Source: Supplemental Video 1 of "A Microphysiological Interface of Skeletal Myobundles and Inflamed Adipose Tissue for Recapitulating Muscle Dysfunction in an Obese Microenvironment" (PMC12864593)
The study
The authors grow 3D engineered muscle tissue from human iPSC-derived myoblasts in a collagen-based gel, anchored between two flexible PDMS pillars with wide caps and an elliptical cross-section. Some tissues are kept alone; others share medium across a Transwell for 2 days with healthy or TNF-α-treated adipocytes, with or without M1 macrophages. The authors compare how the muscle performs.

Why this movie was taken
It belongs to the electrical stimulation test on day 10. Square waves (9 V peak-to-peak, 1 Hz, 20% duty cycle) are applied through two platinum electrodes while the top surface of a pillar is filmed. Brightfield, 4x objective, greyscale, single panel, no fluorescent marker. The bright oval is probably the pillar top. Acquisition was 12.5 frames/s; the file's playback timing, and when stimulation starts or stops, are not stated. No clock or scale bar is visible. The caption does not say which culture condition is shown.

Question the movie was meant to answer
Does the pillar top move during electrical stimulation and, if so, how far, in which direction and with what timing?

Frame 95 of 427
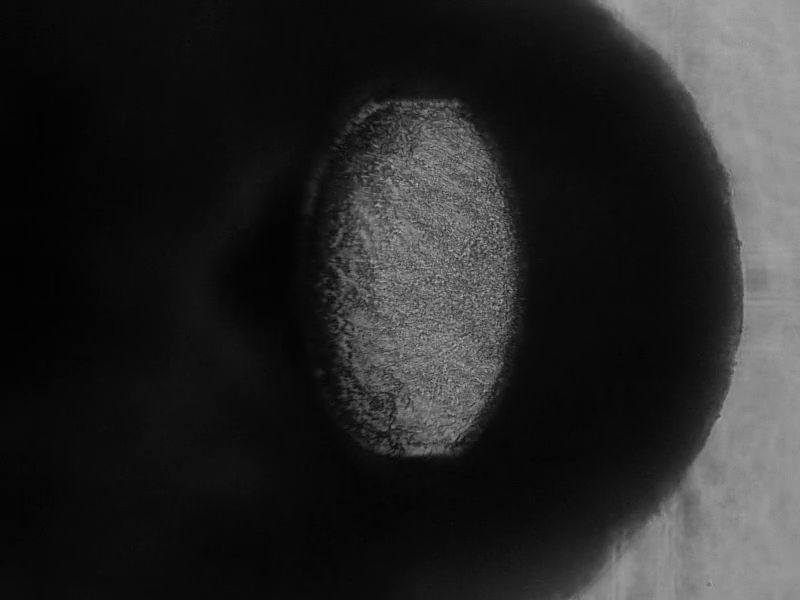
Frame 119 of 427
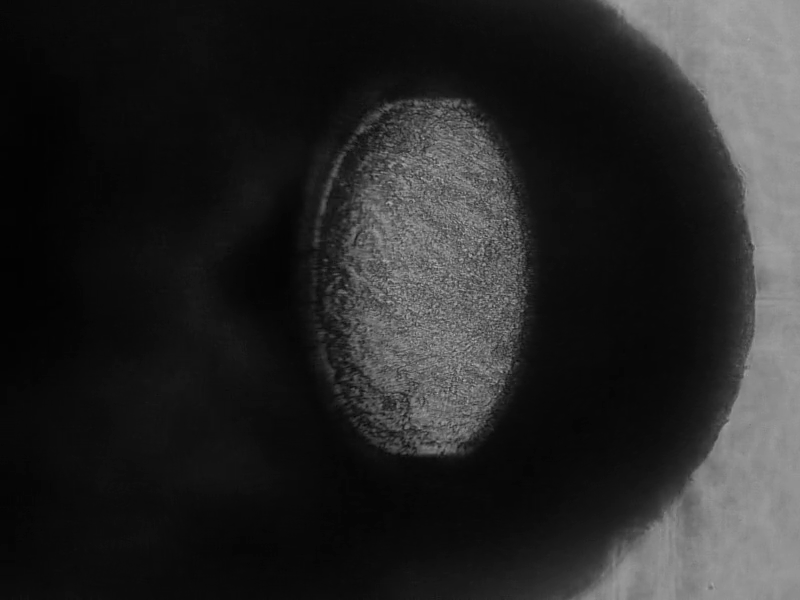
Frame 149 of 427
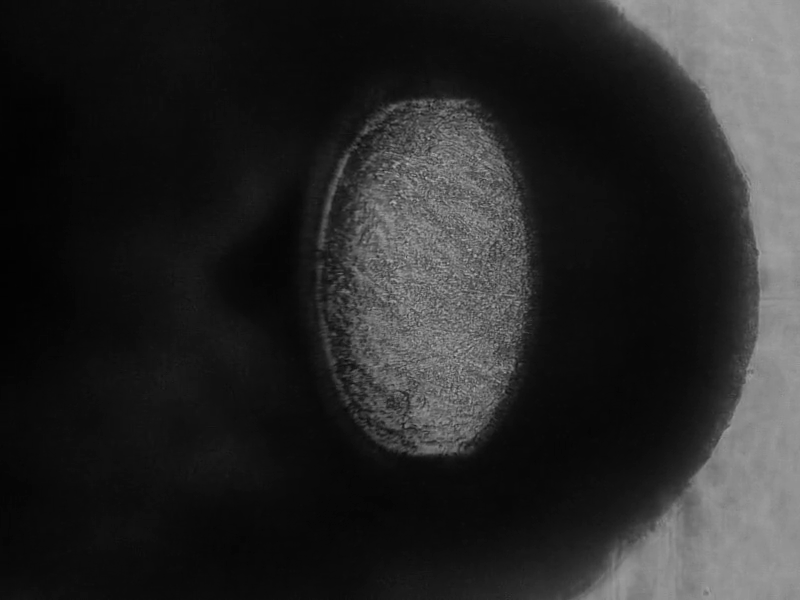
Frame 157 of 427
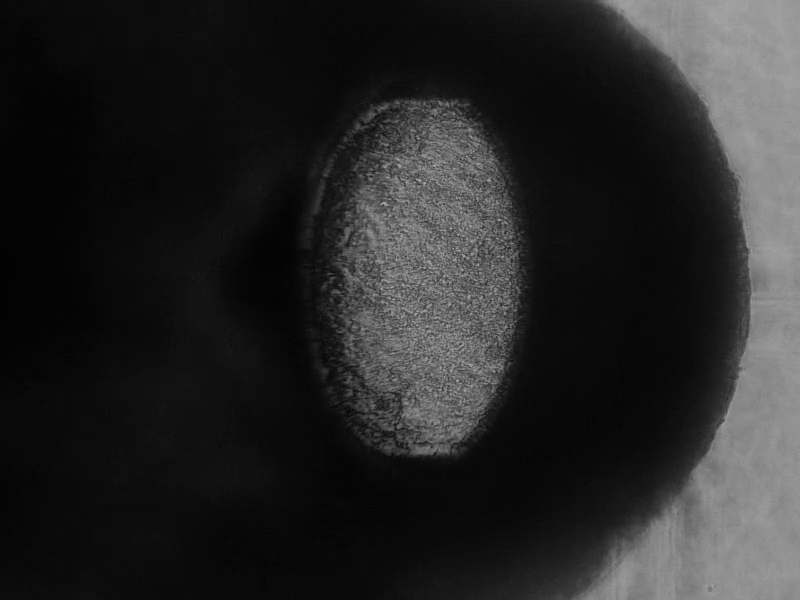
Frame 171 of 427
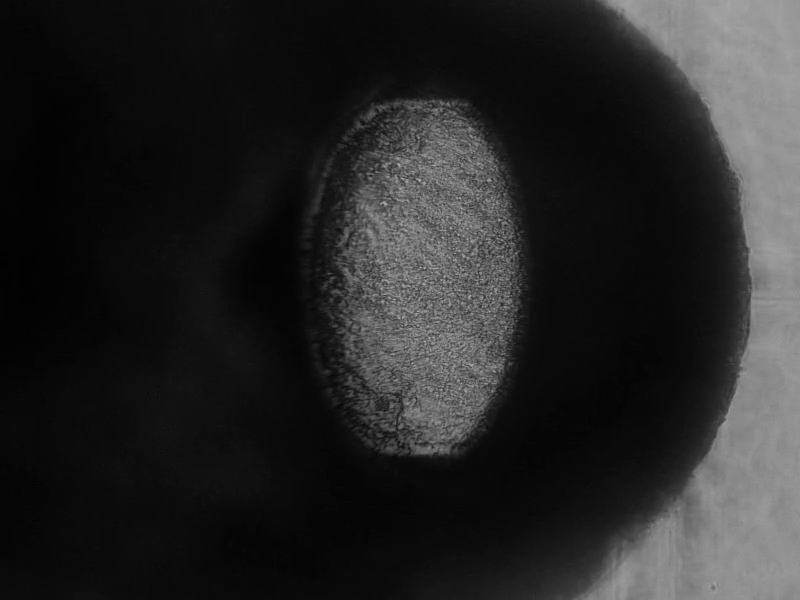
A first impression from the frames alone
First contraction is nearly twice as large and has no hold, then the response settles at once to a smaller, plateaued form. Seen: the first pull reaches about 8-9% of the oval's short axis over three acquired images (about 4%, 3-4% and 1%) and recoils immediately. Pulls two to five add only about 4.5-5% each, hold for about three images and then release. The change happens in one step between pulls one and two and then stays stable, unlike the gradual decline expected of ordinary fatigue. Reported for the study's second movie: its first pull is also the largest, so this may not be a one-off. Inference: rested calcium stores or release channels may give a bigger first transient that is not refilled within about 1.1 s; slow collagen recovery may limit later shortening; or the first pulse on unpolarised platinum electrodes may deliver a different current. The change in waveform as well as size suggests more than simple scaling. If the authors average over pulls, including the first could bias their force comparison.

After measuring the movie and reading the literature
First muscle pull is largest, then pulls shrink
When lab-grown human muscle is shocked repeatedly after a rest, its first pull on the pillar is about 1.6-1.8 times the second in both of the study's two movies, but the twitch keeps much the same shape, and the settling is abrupt in one tissue and gradual in the other.

A rested muscle may answer its first shock differently from those that follow. The first reader saw a first pull nearly twice as large, without a hold, followed at once by a stable smaller form. What causes this cannot be tested here: there is no stimulus record, calcium signal, varied rest or passive gel.

The size difference is real in 2 of 2 movies, one tissue each. In this movie the pillar top moves 16.8 pixels on the first pull, then 9.5, 9.1, 9.1 and 8.5. Three patches give first-to-second ratios of 1.63-1.84, far above the 0.3 pixel wander before stimulation. The second movie gives 104.5, 63.4, 34.4, 29.1 and 23.8 pixels, with three patches at 1.62-1.66.

The one-step settling holds in 1 of 2 movies, and there only for the oval measured from each preceding trough. The tissue margin declines further, and peaks measured from initial rest keep sinking to 0.42 of the first. The second tissue declines over several pulls.

The change of form is not supported. Scaled to its own peak, the first pull has nearly the same shape as the others, 4.9 images wide at half height against 5.3-5.5. Counting images above 90% of peak gives one against three, as the reader saw, but its neighbours miss that line by two or three percent. The second movie shows no consistent change of width.

My best guess is an early decline of twitch size within the muscle cells (about 50%), inferred from the conserved shape. Passive mechanics comes next (about 25%): the second tissue has not relaxed when pulled again, and its second peak, counted from rest, is still 86% of the first. A stronger first electrical pulse (about 20%) could explain this movie's single step but not the continued fall in the other; the authors draw a two-phase pulse.

The paper's figures show two stills and one force value per tissue, with no time trace. Its Methods use maximum displacement, so the reader's concern about averaging does not apply. A maximum over the whole recording would choose the first pull in both movies. Trough-to-peak, the two tissues differ about 2.9-fold on pull one and 1.1-1.3-fold on pull five, but counted from initial rest they still differ about twofold or more. That convergence is therefore weak.

The nearest opened paper, PMC10656354, plots pillar displacement at 1 Hz without discussing first twitches in the passages read. What is left as new is a set of numbers for two tissues, useful chiefly as a measurement caution.

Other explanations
(1) Passive mechanics (about 25%): incomplete return, creep, slack or anchorage slip. FOR: movie 2 starts pull 2 at +27 px and pull 3 at +14 px, so trough-to-peak understates pull 2; measured from initial rest its second peak is still 86% of the first. In movie 1 the rest position moves and margin and oval decline differently. Fig. 3 shows that simulated stiffness depends on where the tissue grips, 2.96-5.30 µN/µm, so slip would change displacement. AGAINST: in movie 1 pull 2 starts within about 1 px of rest at the oval centre yet is 42% smaller. 
(2) Different first electrical pulse, from platinum polarisation or generator start-up (about 20%). FOR: no current record; movie 1's one-step drop would fit. AGAINST: Fig. 5B draws a two-phase pulse, limiting net charge build-up; movie 2 continues to fall strongly at pull 3, which a first-pulse-only effect does not explain. 
(3) Sampling, dropped images or tracking (under 5%). AGAINST: a twitch 5-7 images wide does not lose 40% of its peak through sampling phase; independent trackers and edges agree. Movie 2 has image-timing irregularities around pull 2 (values repeat), so that amplitude is less certain. 
(4) Pillar-top tilt as the whole cause (under 5%): Fig. 3B shows the bent top tilting, which can explain texture changes and patch differences, but the oval edge and margin show the same first-pull excess.

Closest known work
Nearest opened: PMC10656354 (passages read). Same: human iPSC-derived muscle on flexible pillars, displacement plotted at 1 Hz. Differs: no comparison of first and later twitches in the passages read; its figure was not viewed, so such a pattern could be there. What is left as new: only the pull-by-pull numbers for these two tissues. 
PMC9282836 (passages): platinum-electrode myobundles, displacement during 40 s of stimulation; main figure shows the 10-20 s stretch as a repeatable pattern, full recording in its supplement (not seen). 
PMC7712960 (passages): iPSC myotubes on cantilevers, 0.5 Hz, 250 ms pulses; mean amplitudes. 
PMC11464147 (passages): fatigue over 10 min of repeated tetani; slower process. 
PMC12087525 (12,000 characters): calcium over successive 2 Hz pulses in skinned rat fibres; no force. 
PMC3534077 (passages): C2C12 at 1 Hz; calcium response comparable after 1-3 h; first pulse not separated. 
PMC9126583 (passages): review of force methods; no first-twitch rule in passages read. 
PMC5131563 (passages) and PMC10427763 (passages): fatigue under other protocols. 
PMC8233665: tried, not in the open collection. 
That twitch size can fall over the first beats after rest is established knowledge recalled here; none of the passages read demonstrates it.

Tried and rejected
Whole-region phase correlation gave a smaller first pull (15.2 px), probably held back by fixed background; replaced by texture tracking. A check returned nothing, presumably a timeout. Fixed-template correlation falls to about 0.42 at the centre, so the chained tracker (minimum 0.79) was used as the main measure in movie 1; its minimum is 0.73 in movie 2. The oval's left edge was too noisy for pull shapes. Splice or repeat artefact: repeats are slower acquisition shown at a higher frame rate. Separate no-hold waveform: rejected by normalised traces. General one-step settling: rejected by movie 2. An earlier width for movie 2 (460 px, by eye) was replaced by measured 403-441 px over most rows. The claim that the two tissues converge by pull 5 was weakened after changing the baseline. Ten literature searches gave no direct match.

